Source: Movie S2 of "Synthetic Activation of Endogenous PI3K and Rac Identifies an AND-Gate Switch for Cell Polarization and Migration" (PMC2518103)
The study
The authors use a chemical dimerizer, iRap, to activate endogenous PI3K or Rac quickly in differentiated HL-60 (neutrophil-like) cells, without receptor stimulation, and film how the cells respond.

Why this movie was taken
It is the Rac activation experiment. Cells were transfected with YF-Tiam1 (YFP-FKBP fused to the GEF domain of Tiam1, a Rac activator) and a membrane-targeted FRB (Lyn-FRB); iRap is designed to recruit YF-Tiam1 to the plasma membrane. Upper panel: YF-Tiam1 (YFP), marking transfected cells. Lower panel: nuclei labelled with DyeCycle; untransfected cells can appear here too. The two panels are presumably the same field. Cells sit on fibronectin-coated glass at room temperature, imaged by spinning-disk (Nipkow) confocal. The printed clock (min:sec) runs from 00:00 to 12:15, 50 frames, about 15 s apart. The exact frame of iRap addition is not stated, and no scale is given for the movie.

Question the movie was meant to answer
How do the shape, edge and position of YF-Tiam1 cells behave over time when Rac is synthetically activated?

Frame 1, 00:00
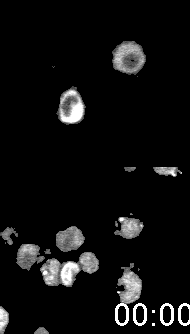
These are neutrophil-like cells, built to crawl: Rac-GTP, acting through the WAVE complex and Arp2/3, drives branched actin that pushes out a leading edge, while RhoA and myosin II contract the rear. Normally a chemoattractant receptor starts this. Here iRap should bypass the receptor by bridging FKBP on YF-Tiam1 to Lyn-FRB, bringing the GEF domain to the plasma membrane, where it can load endogenous Rac with GTP. The input carries no outside direction, so the test is whether Rac activation alone makes the cells spread or ruffle all round, or lets them polarize and move.

At the start, two transfected cells look quiet. One is nearly round; the other is brighter, so probably expresses more YF-Tiam1, and is slightly oval. Neither has a broad lamellipod or a drawn-out tail. YF-Tiam1 fills the cytoplasm, is low over the nucleus and forms no distinct rim at the membrane, which fits a GEF not yet recruited, although a thin rim could be missed at this resolution. The bright cell's strongest signal lies to one side of its nucleus, probably where the cytoplasm is thickest. DyeCycle shows that this cell's bean-shaped nucleus is flanked by nuclei of apparently untransfected cells, which serve as internal controls and are possible contacts or obstacles.

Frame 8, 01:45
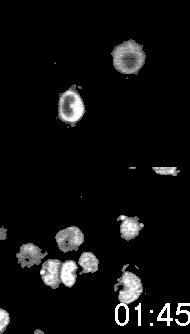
The transfected cells are still essentially unpolarized: neither has moved, spread broadly or formed a tail, so any Rac activation so far has not become sustained protrusion. The edge may be starting to stir. By 01:45 the bright cell has small, faint projections at two opposite ends, and the round cell's outline has become slightly scalloped. These could be early actin-driven ruffles, but the upper projection has come and gone before and dim edges flicker, so they are not yet evidence of a response.

Inside the bright cell, the bean-shaped nucleus gradually becomes more compact in outline, and the strongest YF-Tiam1 signal becomes less concentrated at one end. The nucleus has probably turned or tilted, shifting the surrounding cytoplasm. YF-Tiam1 still shows no distinct membrane rim, so recruitment is not demonstrated. Several nuclei, including those of apparently untransfected cells, look brighter, probably from continued DyeCycle uptake or a focus change rather than Rac signalling.

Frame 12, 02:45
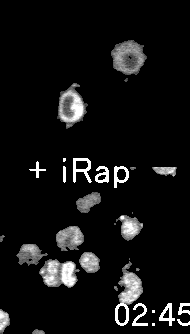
The label marking iRap addition first appears at 02:45, so this interval should show the resting state, yet the bright cell is already growing slowly. Its upper and lower projections persist from 01:45 and lengthen, a point on one flank lasts from 02:00, and by 02:45 its footprint is about 14% larger than its steady level around 01:15. Only a spike on the other flank comes and goes within 30 seconds. YF-Tiam1 dims a little in both cells, while the round cell's footprint barely changes. The bright cell may be flattening spontaneously onto fibronectin, with basal actin turnover pushing its edge, or iRap may have been added before the label; the frames cannot separate these. Neither cell body moves, and YF-Tiam1 remains cytoplasmic without a clear membrane rim.

The most abrupt change is in an apparently untransfected cell, whose elongated nucleus emerges from 02:00 and fills out by 02:45 while shifting toward the other cells, with no matching YF-Tiam1 signal. That cell is probably settling or crawling into the focal plane; dye uptake alone is less likely to explain so sudden an appearance. Because it precedes the label and lacks the GEF, it is not evidence of synthetic Rac activation.

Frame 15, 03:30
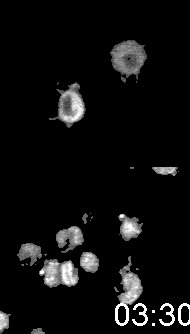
Within 45 seconds of the iRap label appearing, the transfected cells protrude at more sites than before it. In the bright cell the projection already present at the upper end thickens into a broad knob, a second point forms beside it, and from 03:15 a thin process grows from the lower flank, where a short-lived one stood at 02:15. The round cell sends out two short, thin projections on its lower side and enlarges its footprint by about a tenth, its first clear growth. Neither cell body moves, so this is multi-site protrusion without a chosen front, as expected if Rac drives actin assembly around the membrane. That reading is still provisional, because the bright cell's edge began to grow before the label. Its strongest cytoplasmic YF-Tiam1 signal also keeps fading, but that fade likewise began earlier, and all nuclei dim together at 03:00, so focus contributes. With no rim visible, the fading does not show recruitment.

The untransfected cell's elongated nucleus vanishes in the same 03:00 dip but does not return when the others recover, and a faint trace appears nearby from 03:15. It was probably loosely attached and was displaced or carried out of focus, perhaps during iRap addition, so settling now looks less likely.

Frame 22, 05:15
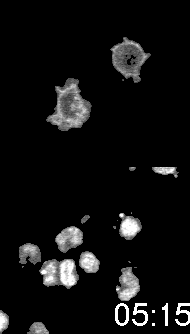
YF-Tiam1 has now reached the plasma membrane in the round cell, while the bright cell turns its scattered projections into broad, spreading protrusions. From 04:15 to 05:00 the round cell's cytoplasm dims while a distinct YF-Tiam1 rim appears, going from no brighter than the interior to about one and a half times as bright, as expected if iRap is coupling the GEF to Lyn-FRB. Protrusion began before this rim could be seen, so either too little recruited GEF to resolve was enough to start it, or the first projections did not need it.

In the bright cell, the thin lower process widens from 04:15 and joins a sheet that spreads along the lower edge and opposite flank. The footprint grows by about 60% between 03:30 and 05:15, with almost no retraction between 04:00 and 05:00. This fits Rac-driven Arp2/3 branching replacing spikes with lamellipods. The cell has bright internal ridges, probably folded or steep membrane such as ruffles, but no continuous rim yet. Its total YF-Tiam1 signal in the optical section rises by about a third, too fast for new synthesis, so the cell is probably flattening into the focal plane. The round cell makes mostly pointed projections, perhaps because it carries less GEF, though two cells cannot establish that.

Neither cell body travels: protrusion is strong but still multidirectional. Neighbouring untransfected nuclei mostly hold position, which argues against a general disturbance.

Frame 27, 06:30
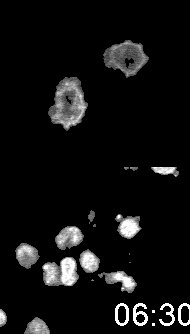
The recruited GEF keeps protrusion going in the transfected cells, but sites turn over: old extensions withdraw as new ones form. The bright cell pulls in its pointed lower process by 05:45 and later much of the sheet on the opposite flank, while its upper protrusion broadens and a new lobe grows from the other flank by 06:15. The round cell shortens its spikes until about 06:00, then pushes out a broad, dim lobe on one side by 06:30. This is its first lamellipod-like front, so its earlier restriction to points was not a fixed limit. YF-Tiam1 marks the rim beyond that lobe too, so local actin assembly, adhesion or contractility probably helps choose where protrusion succeeds.

Neither transfected nucleus travels appreciably. By contrast, an apparently untransfected neighbour bends and stretches its lobed nucleus sideways, probably while crawling or reorienting. Shape change and movement therefore also occur without detectable YF-Tiam1, making the neighbours less quiet controls than I implied at 05:15.

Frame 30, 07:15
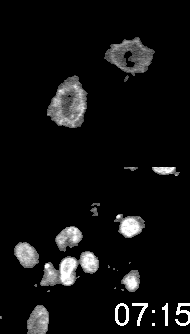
The recruited GEF still drives turnover rather than travel: protrusions merge, withdraw and reappear, with no lasting front. In the bright cell, the flank lobe broadens and merges with the lower margin while the lower point disappears, leaving a smoother outline that tapers toward the upper end. A dimmer, probably thin lamella surrounds the brighter perinuclear cytoplasm, and the nucleus stays in place.

The round cell withdraws its new lobe to a point by 06:45, so my "front" at 06:30 was only transient. By 07:15 it has widened on both flanks and extended its upper edge, while its lower edge draws in, leaving a small YF-Tiam1-positive remnant, perhaps a retraction fibre. Its nucleus shifts only slightly. Competition for actin machinery or membrane tension could explain this trading of sites.

The untransfected neighbour's bent nucleus becomes compact by 07:00, suggesting its stretched lobe was pulled in or left focus. Another untransfected nucleus advances into the field, so motility is not confined to GEF-expressing cells.

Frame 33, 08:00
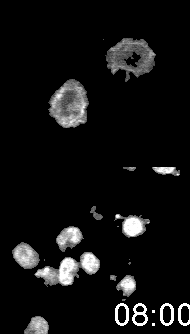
The recruited GEF still drives protrusion without a lasting direction, but the two transfected cells now use it differently. The bright cell draws in its flank lobe and blunts its tapered upper end, becoming a smoother oval by 08:00. It does not shrink: its footprint is within 2% of that at 07:15, so extension and withdrawal now nearly balance. YF-Tiam1 still forms ridges along both flanks, inside a dimmer fringe, so this smoothing is probably not loss of recruitment. Contractility or membrane tension may be checking Rac-driven spreading.

The round cell spreads more evenly, with a footprint nearly a fifth larger: its pointed flanks fill out into a broad margin, while a jagged protrusion on its lower flank narrows to a corner by 07:45. Also by 07:45 a thin strand joins the cell to the remnant outside its lower edge, supporting a retraction fibre, though a new spike could have reached it. Its nucleus shifts slightly away from the bright cell, whose own nucleus holds position.

An untransfected neighbour touching the bright cell pushes a nuclear lobe away from it; the bright cell's YF-Tiam1 sheet overlaps the near side of that nucleus, so crowding may contribute. The nucleus that had advanced into the field backs out toward its edge. Displacement is thus clearest in cells without detectable GEF.

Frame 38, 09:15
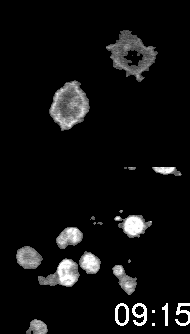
The recruited GEF still sustains protrusion without travel, but the round cell now comes closest to having a front and a rear. It loses the lower strand by 08:30, whether a retraction fibre or a withdrawn spike, then from 08:45 forms a new pointed process on the lower flank. From 09:00 it pushes a broad, dim, probably thin lobe from the opposite side. Its flanks also sharpen into corners and its nucleus hardly moves, so any polarity is partial and may be transient. A small, faint YF-Tiam1 spot also appears beside its nucleus from 09:00, perhaps internalized membrane carrying Lyn-FRB, or a fold.

The bright cell keeps a smooth outline near its widest footprint, with a pointed lower end and a small upper knob. Its YF-Tiam1 outlines the margin more continuously from 08:15, and by 09:15 the rim is about 15% brighter than the interior, consistent with continued membrane recruitment, although flattening could contribute. Its bean-shaped nucleus fills out, probably by turning.

Untransfected neighbours reshape more: one nucleus separates into two joined lobes by 09:15, and another, beside and partly overlapped by the bright cell, shrinks and then stretches away again. Nuclear deformation therefore does not require detectable GEF.

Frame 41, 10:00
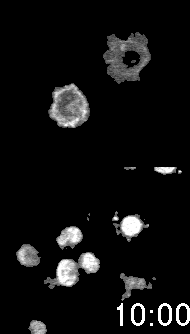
The recruited GEF lets the round cell change the side on which it spreads. The lobe and opposing pointed process that suggested a front and rear at 09:15 do not last: the process shortens by 09:30 and is gone by 10:00, when a notch flanked by two lobes replaces the upper lobe. From 09:45 the cell spreads broadly on the flank nearest the bright cell, while its opposite edge becomes smooth and draws inward. The cell body's footprint shifts that way first and the nucleus follows more slowly, ending up near the withdrawing edge, so the cell may be shuffling sideways, although 45 seconds cannot establish directed movement. Rac-driven actin assembly on one side, with contraction or membrane tension on the other, could produce this. The footprint is now the largest so far, nearly twice that at the start. As the cell thins, its YF-Tiam1 rim stops standing out from the interior, probably because much of the sheet is now membrane. The spot beside its nucleus brightens.

The bright cell withdraws its lower point and becomes rounder without losing area, and YF-Tiam1 keeps a strong rim, so sustained recruitment alone does not ensure extended protrusions.

Among untransfected neighbours, the two-lobed nucleus shrinks its smaller lobe and then splays into a dim, branched shape, probably by deforming or shifting in focus.

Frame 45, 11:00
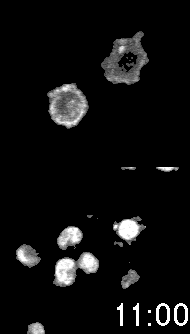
The recruited GEF now coincides with the round cell's clearest front-to-rear asymmetry. Its two upper lobes collapse as one withdraws and the other narrows to a point by 10:45, then to a slender, knobbed process by 11:00. Meanwhile the opposite, lower edge advances until 10:45, when the footprint is about twice its starting size. The nucleus follows in small, steady steps, about a fifth of its own diameter, continuing the movement toward the bright cell's side suspected at 10:00 but now with a component toward the lower edge. The narrow process is probably a rear being drawn out between an attachment and the moving body, though a new protrusion could look similar. By 11:00 the front pulls back into a smooth, brighter margin, so persistence is unproven. The YF-Tiam1 spot beside the nucleus becomes the brightest signal in the cell and keeps its place, as an internal membrane compartment might; it is separate from the small DyeCycle spot near the same nucleus.

The bright cell keeps its rounded outline, position and YF-Tiam1 rim, apart from a small upper corner.

Two untransfected neighbours show less nuclear extension: the branched nucleus loses its arms and is compact but smaller by 10:45, so it retracted them or they left focus, and the one beside the bright cell dwindles to a fringe that its YF-Tiam1 sheet now largely covers.

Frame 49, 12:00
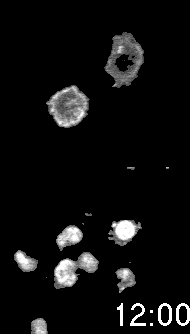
The round cell loses the front-to-rear asymmetry it had at 11:00. Its slender upper process shortens to a corner by 11:30, as a retracting rear could, but a broad lobe then pushes out from that same side by 11:45. The supposed front meanwhile narrows into a pointed lower process as both flanks draw in. The cell is now elongated with protrusions at both ends, so the "rear" and "front" I proposed were not stable. Its nucleus nevertheless keeps drifting toward the bright cell's side in small steps, as it has since 09:00, and has now covered almost half its own diameter. The nucleus is therefore slowly shifted within a cell that gains no lasting front, perhaps recentring after the footprint moved that way around 09:45. With GEF recruited around the membrane, actin assembly can probably restart almost anywhere, while contractility or tension limits it elsewhere.

The bright cell first smooths its outline, then makes only small points by 12:00. It stays in place with its YF-Tiam1 rim at its most distinct, about 30% brighter than the interior, so the two cells still differ in response.

Untransfected neighbours continue reshaping: one nucleus bends into a hook by 11:45, another becomes bean-shaped, and a third edges farther into the field.

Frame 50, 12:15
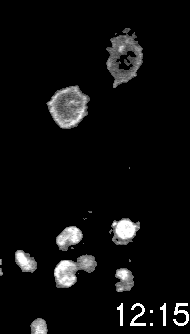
In the last 15 seconds the recruited GEF is still remodelling the round cell's edge, with no sign that a front is being fixed. Its upper lobe frays into dim, detached-looking pieces just beyond the margin. These are probably a lamella or ruffles too thin to register continuously, rather than material being shed. One flank corner smooths while a small point appears higher up, and the lower process narrows to a single tip. The nucleus barely shifts, and the YF-Tiam1 spot beside it persists.

The bright cell keeps its rounded outline and place. Its YF-Tiam1 rim is as distinct as 15 seconds earlier, so the GEF remains at the membrane about nine and a half minutes after the iRap label. In these two cells, then, recruitment was followed by spreading, repeated protrusion and ruffling but not by stable polarity or sustained travel. Rac-GTP and actin were not imaged, so the link to them is inferred.

The hooked untransfected nucleus fills out its lower lobe, so reshaping continues without detectable GEF. The nucleus on the other side of the bright cell dims sharply, probably because that neighbour is lifting or moving out of focus.

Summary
Recruiting YF-Tiam1, a Rac GEF, to Lyn-FRB at the plasma membrane should load endogenous Rac with GTP and drive Arp2/3-dependent protrusion without a receptor or an outside direction. Until the iRap label appears at 02:45, YF-Tiam1 is cytoplasmic and neither cell body moves, though the bright cell's edge starts to grow slowly about a minute before the label. By 03:30 both cells protrude at more sites. From 04:15 to 05:00 the round cell's cytoplasm dims and a YF-Tiam1 rim appears, while the bright cell's spikes widen into sheets; its own continuous rim emerges only from 08:15 to 09:15. Protrusions then form, merge and withdraw. The bright cell grows to about 1.85 times its starting footprint and smooths its outline from 08:00, but it still covers about 1.65 times that area at 12:15, so it rounds up rather than shrinking back. The round cell reaches twice its starting footprint at 10:45. It shows brief asymmetries at 09:15, 10:00 and 11:00, each lost within about a minute, while its nucleus shuffles about a quarter of its diameter away from the bright cell, then almost half a diameter back. Contractility, adhesion and membrane tension probably decide where protrusion succeeds; in neutrophils, protrusion raises membrane tension, which inhibits actin assembly at a distance (PMC4900667).

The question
The movie answers it partly. After iRap, YF-Tiam1 cells spread, gain a membrane rim, and repeatedly extend and withdraw spikes, lobes and probable ruffles around the edge, but show no stable front or sustained travel. Compare 00:00 with 03:30 for onset, 07:15 for broad spreading, and 10:00 and 12:15 for shifting protrusion sites and the bright cell's rim. In the companion PI3K movie, by contrast, two activated cells elongate and move by roughly 0.8 and 1.5 cell diameters in a similar time; here neither footprint shifts by more than a fifth of a diameter overall. The change in edge behaviour is clear. Its cause is less so: there are only two transfected cells, some growth precedes the label, and there is no recruitment-only control and no Rac-GTP or actin readout. Untransfected cells reveal only their nuclei, some of which move. Room temperature and strong adhesion could also limit travel, and slower polarization could follow later.

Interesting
1. The brighter cell settles while the dimmer cell keeps protruding. From 08:00 the bright cell extends new edge amounting to only 2-5% of its footprint every 15 seconds, about its resting rate, despite a strong rim; the round cell extends 10-18% between 09:00 and 10:15. High GEF dose might saturate protrusion or raise tension. Low confidence, with one cell each. Test: relate YF-Tiam1 level and iRap dose to edge dynamics in many cells, with a Rac biosensor.

2. A YF-Tiam1 spot appears beside the round cell's nucleus at 09:00, brightens until 11:00 and persists. It could be internalized membrane carrying Lyn-FRB and the GEF, such as a macropinosome or an endosomal compartment, or a membrane fold. The spot is clear, its identity unknown. Test: a fluid-phase tracer and an endosome marker, with z-stacks.

3. A neighbouring untransfected nucleus touching the bright cell's nucleus dwindles by 10:00 and is no longer distinct at 12:15. The bright cell's YF-Tiam1 sheet overlaps it first: almost not at all at 02:45, but about half of what remains by 06:45. The spreading cell may displace it, or the neighbour may crawl away or leave focus. Low confidence. Test: label both cells' membranes and use catalytically dead Tiam1.

